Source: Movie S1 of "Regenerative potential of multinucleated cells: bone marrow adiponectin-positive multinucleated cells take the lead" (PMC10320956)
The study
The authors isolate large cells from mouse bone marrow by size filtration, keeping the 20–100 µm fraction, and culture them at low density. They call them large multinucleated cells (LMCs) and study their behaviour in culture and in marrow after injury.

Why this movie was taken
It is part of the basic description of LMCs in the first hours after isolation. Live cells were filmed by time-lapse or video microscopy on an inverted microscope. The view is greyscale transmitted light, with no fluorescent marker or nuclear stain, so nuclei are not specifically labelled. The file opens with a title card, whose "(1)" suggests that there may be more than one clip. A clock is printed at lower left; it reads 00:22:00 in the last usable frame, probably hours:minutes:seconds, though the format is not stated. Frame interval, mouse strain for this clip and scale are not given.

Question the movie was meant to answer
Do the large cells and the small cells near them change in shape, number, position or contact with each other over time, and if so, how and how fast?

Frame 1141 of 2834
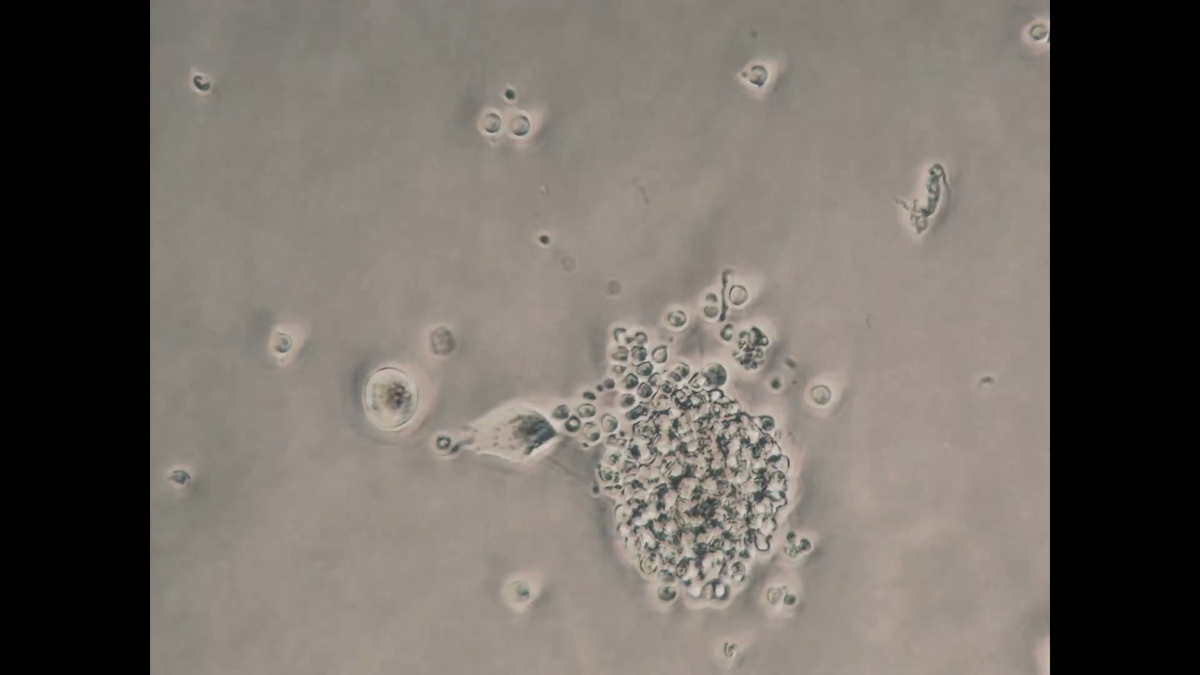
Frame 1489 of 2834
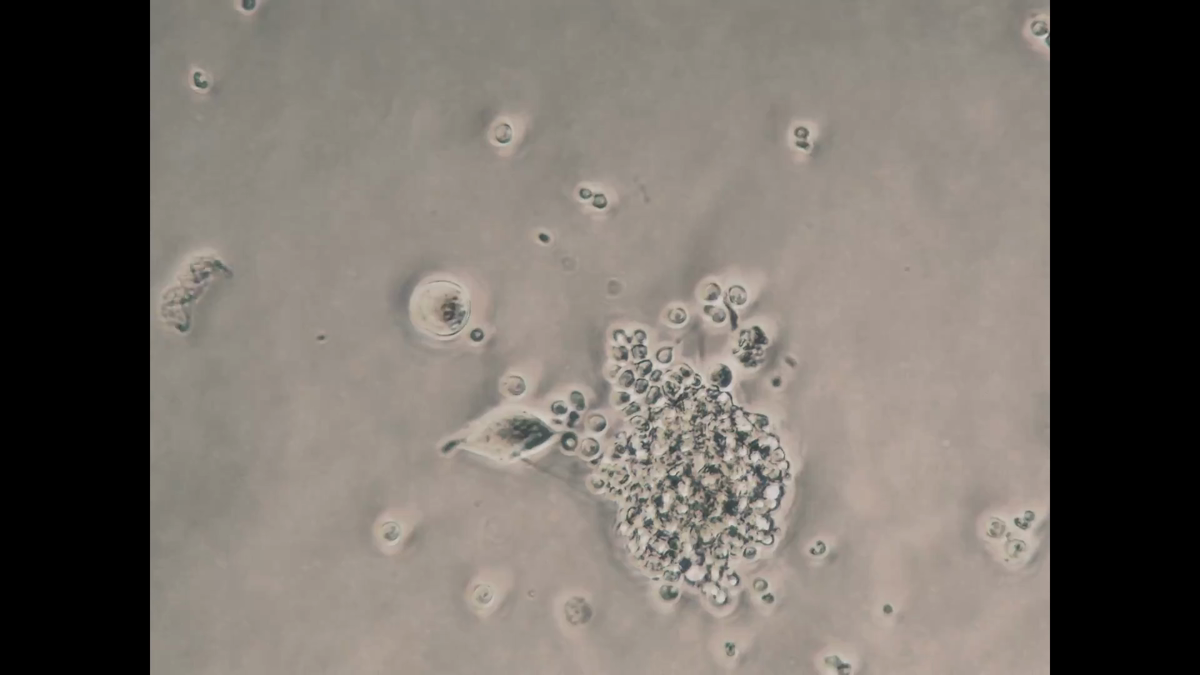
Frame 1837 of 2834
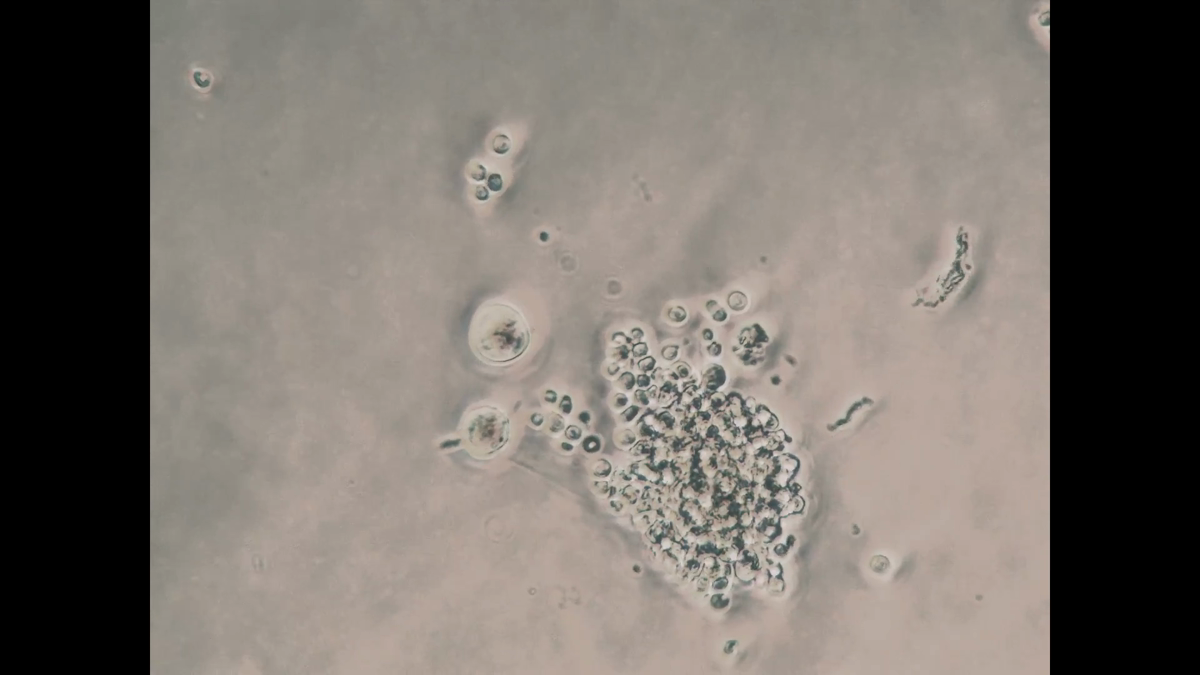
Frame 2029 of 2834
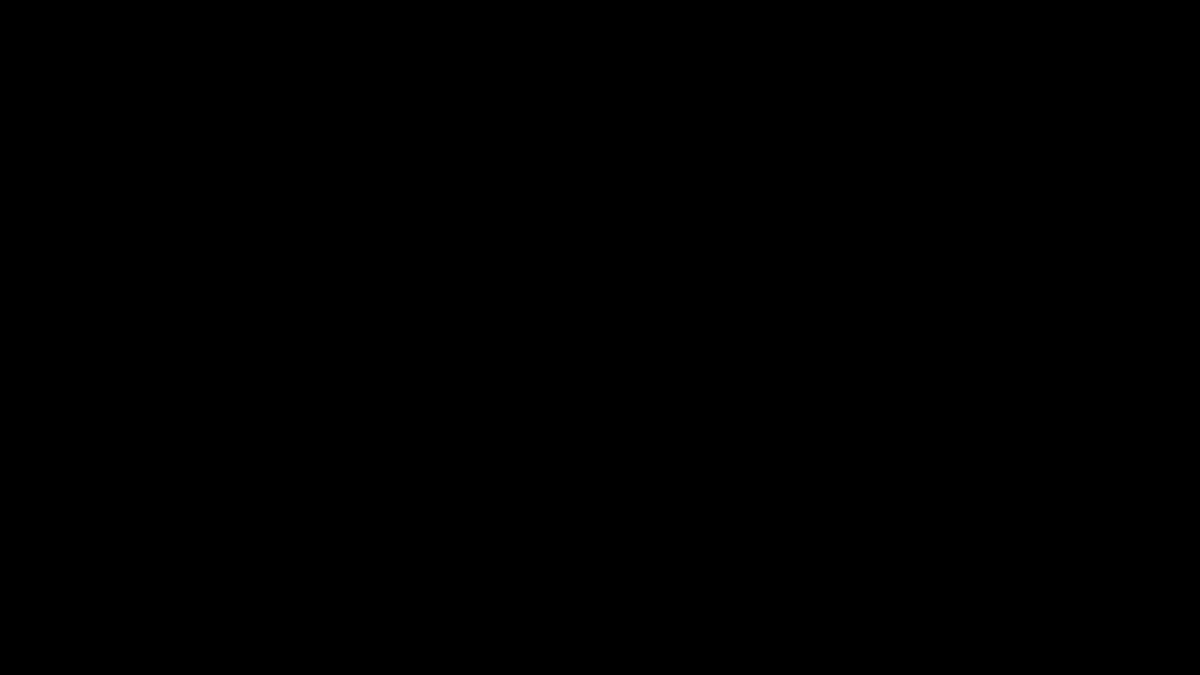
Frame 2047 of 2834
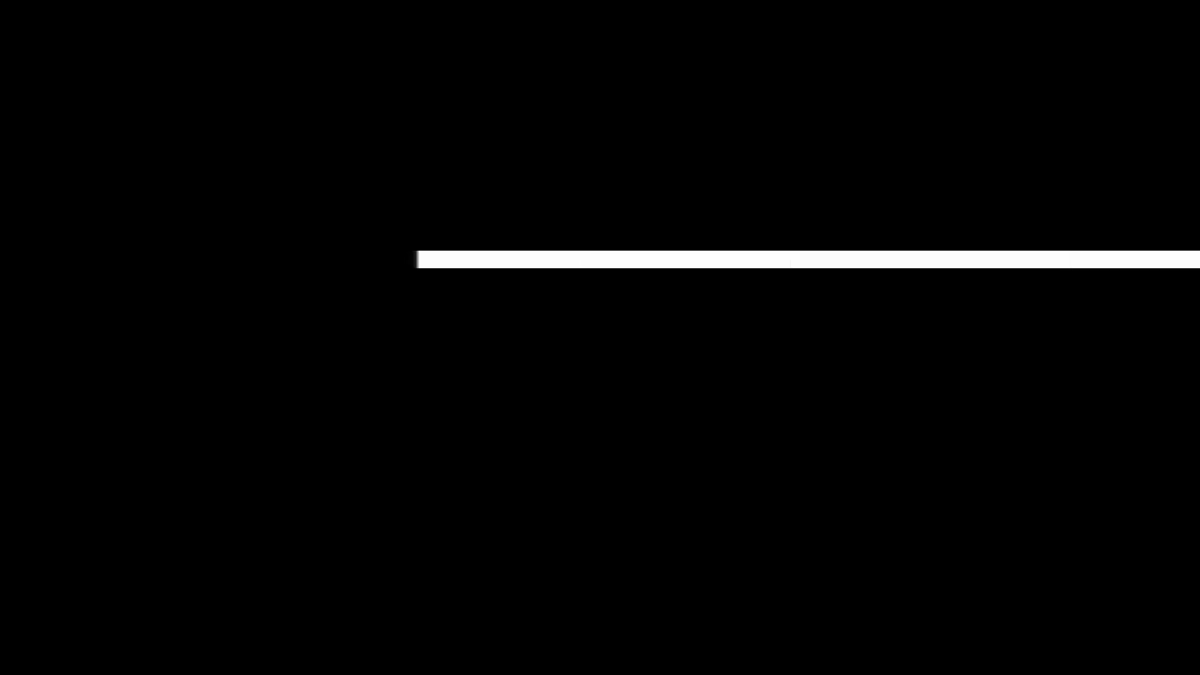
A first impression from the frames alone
The 'freed' large cell swings in an arc around its former partner, then closes in after the partner contracts. Seen: after the visible link fails, the freed cell does not wander. It goes from the outer end of the second cell round to its flank, at a roughly similar centre-to-centre distance until about frame 1565. The distance then shrinks steadily, through the partner's rounding (about frames 1645-1803), until the two meet. Inference: an unseen tether or retraction fibre may still join them, so that the partner's contraction helps reel the cell in. This is not explained in the notes, which treat the cell as independent after the break. Alternatives are an eddy around the mass, crawling along a curved path, or coincidence. The early upstream leg argues against a passive tethered cell simply hanging in the current.

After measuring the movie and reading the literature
A freed marrow cell curves back to its partner
In the one case filmed, a large marrow cell whose visible link to a neighbour had broken moved on a curved path, first against the drift of nearby loose cells, and touched the neighbour again within about an hour; tracking gives no sign that the neighbour's contraction pulled it in, but a thread too thin to see is untested.

What is missing comes first. This is one cell, without membrane or adhesion imaging; flow at its height was not measured, and its late surroundings hold too few loose cells to measure flow. The cause of its movement is therefore inferred.

The movie shows two large rounded marrow cells joined by a strand beside a big cell mass. By about frame 1011 the strand no longer visibly reaches the outer cell. The first reader saw that cell swing round its former partner and close in, and suggested a hidden tether reeled in by the partner's contraction.

The path is real. The cell goes up, then right, then down, and touches the partner around frames 1981-2006. It is only loosely an orbit: distance to the partner's body grows from 124 to 153 px before shrinking, and distance to the tip where the strand had been more than doubles. The best circle for the whole path is centred well off the partner.

The cell was already moving steadily outward before release. On its first leg it climbed 118 px while 8 of 9 loose objects within 120 px went down (15 of 16 within 200 px). Later it moves partly downstream, so drift may help.

Reeling-in is not supported. The approach starts about 250 frames before the fast contraction; during that single contraction the cell slows from 26 to 8-9 px per 100 frames, then resumes; and the gap closes by its own travel. Enhanced averages show the real strand earlier but nothing later in the gap, and debris crosses the gap without a visible jolt, though perhaps at another height.

Against my reading: for 450 frames the distance to the tip holds at 135 +/- 2 px, as a tether would give. A smaller circle with more free parameters fits better, and measured flow would slacken a passive thread. One nearby object also moved up. In clip 2 a freed pair also turns at fairly constant distance from its mass, partly with the flow, without return. A thin or guiding thread cannot be excluded.

The paper describes only budding; Figs 1, 5 and S3 show nothing of this return, and Movies S2 and S3 hold no testable case. The broad outcome is known: just-separated osteoclast bodies can return and fuse again (PMC3349023), and fission products re-fuse in vivo (PMC7938889). Separated satellite-cell sisters occasionally reassociate, little more than strangers associate (PMC3157006). Most likely this is a self-moving cell that met its neighbour again: one modest case of something already described.

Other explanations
1) Unseen tether with reeling-in (first reader), about 10%.
FOR: tip distance is flat at 135 +/- 2 px for 450 frames (1361-1811); the cells meet; in clip 2 the freed pair also stays at 207-214 px from its mass until about frame 2591 while turning, then 182 (positions).
AGAINST: tip distance first more than doubled; a free circle fits that stretch better (rms 0.69 px, centre (444,393), R 83, but with more free parameters); measured flow to about 1686 pushes towards the partner, so a passive thread would be slack; the cell slows in the contraction (1 of 1); distance to the partner's ORIGINAL centre falls just as far (150 to 73 px) as to its moved centre (to 74 px). Enhanced medians show the real link at 791-831 and an unrelated fibre, but nothing later in the gap. Debris sweeps across the cell-to-tip line about 1556-1581 and a loose cell across the centre line about 1191-1241 without a visible jolt; both may have passed at another height. A thread below resolution, or one that only guides, is not excluded.
2) Eddy or passive drift, about 13%. FOR: later leg partly downstream; flow at the larger cell's height unknown; 1 of 9 nearby objects moved up. AGAINST: 8 of 9 moved the opposite way and no tracked object followed the arc.
3) Chemical or contact attraction to the partner, about 8%. FOR: ends in contact. AGAINST: the first leg increases distance; n = 1; untested.
4) Stage drift or splice: excluded for the arc. The one usable background spot stays within about 4 px in cleanly matched frames (several frames gave failed matches), and the partner's tip stays nearly fixed while the cell moves over 100 px.

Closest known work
Nearest: PMC3349023 (opened in passages), Osteoclast Fusion and Fission. Same: multinucleated cells, some from mouse bone marrow; compartments joined by thin tubes move apart, the link breaks, and 'the just separated cell bodies could return to each other and then fuse again'; still-connected compartments may also move back together as the tube shortens. Differs: identified osteoclasts; in the passages read, no track against flow. Left as new: one tracked example, in a cell of unknown identity, of return to contact (not fusion) on a curved path, with no visible pull.
PMC7938889 (opened in passages): osteoclast fission products are motile and re-fuse in vivo.
PMC3157006 (opened in passages): separated satellite-cell sisters occasionally reassociate, and unrelated cells associate nearly as often, so a return need not mean a special bond.
PMC2358978 (not opened, abstract opening only): persistent amoeboid motion without external signals; background.
PMC10320956 (opened): the source.

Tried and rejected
Hough-circle tracking drifted off the cell and was replaced by template tracking plus hand-read anchors (offsets up to about 12 px). Two of three background patches for the drift check were featureless and failed. Tether pivots at body, tip, right end and mass were tested; none is constant over the whole path. Correlation of cell speed with flow was not significant in either leg, which neither proves nor excludes drift. Final fusion: cells touch but outlines remain separate to frame 2021.

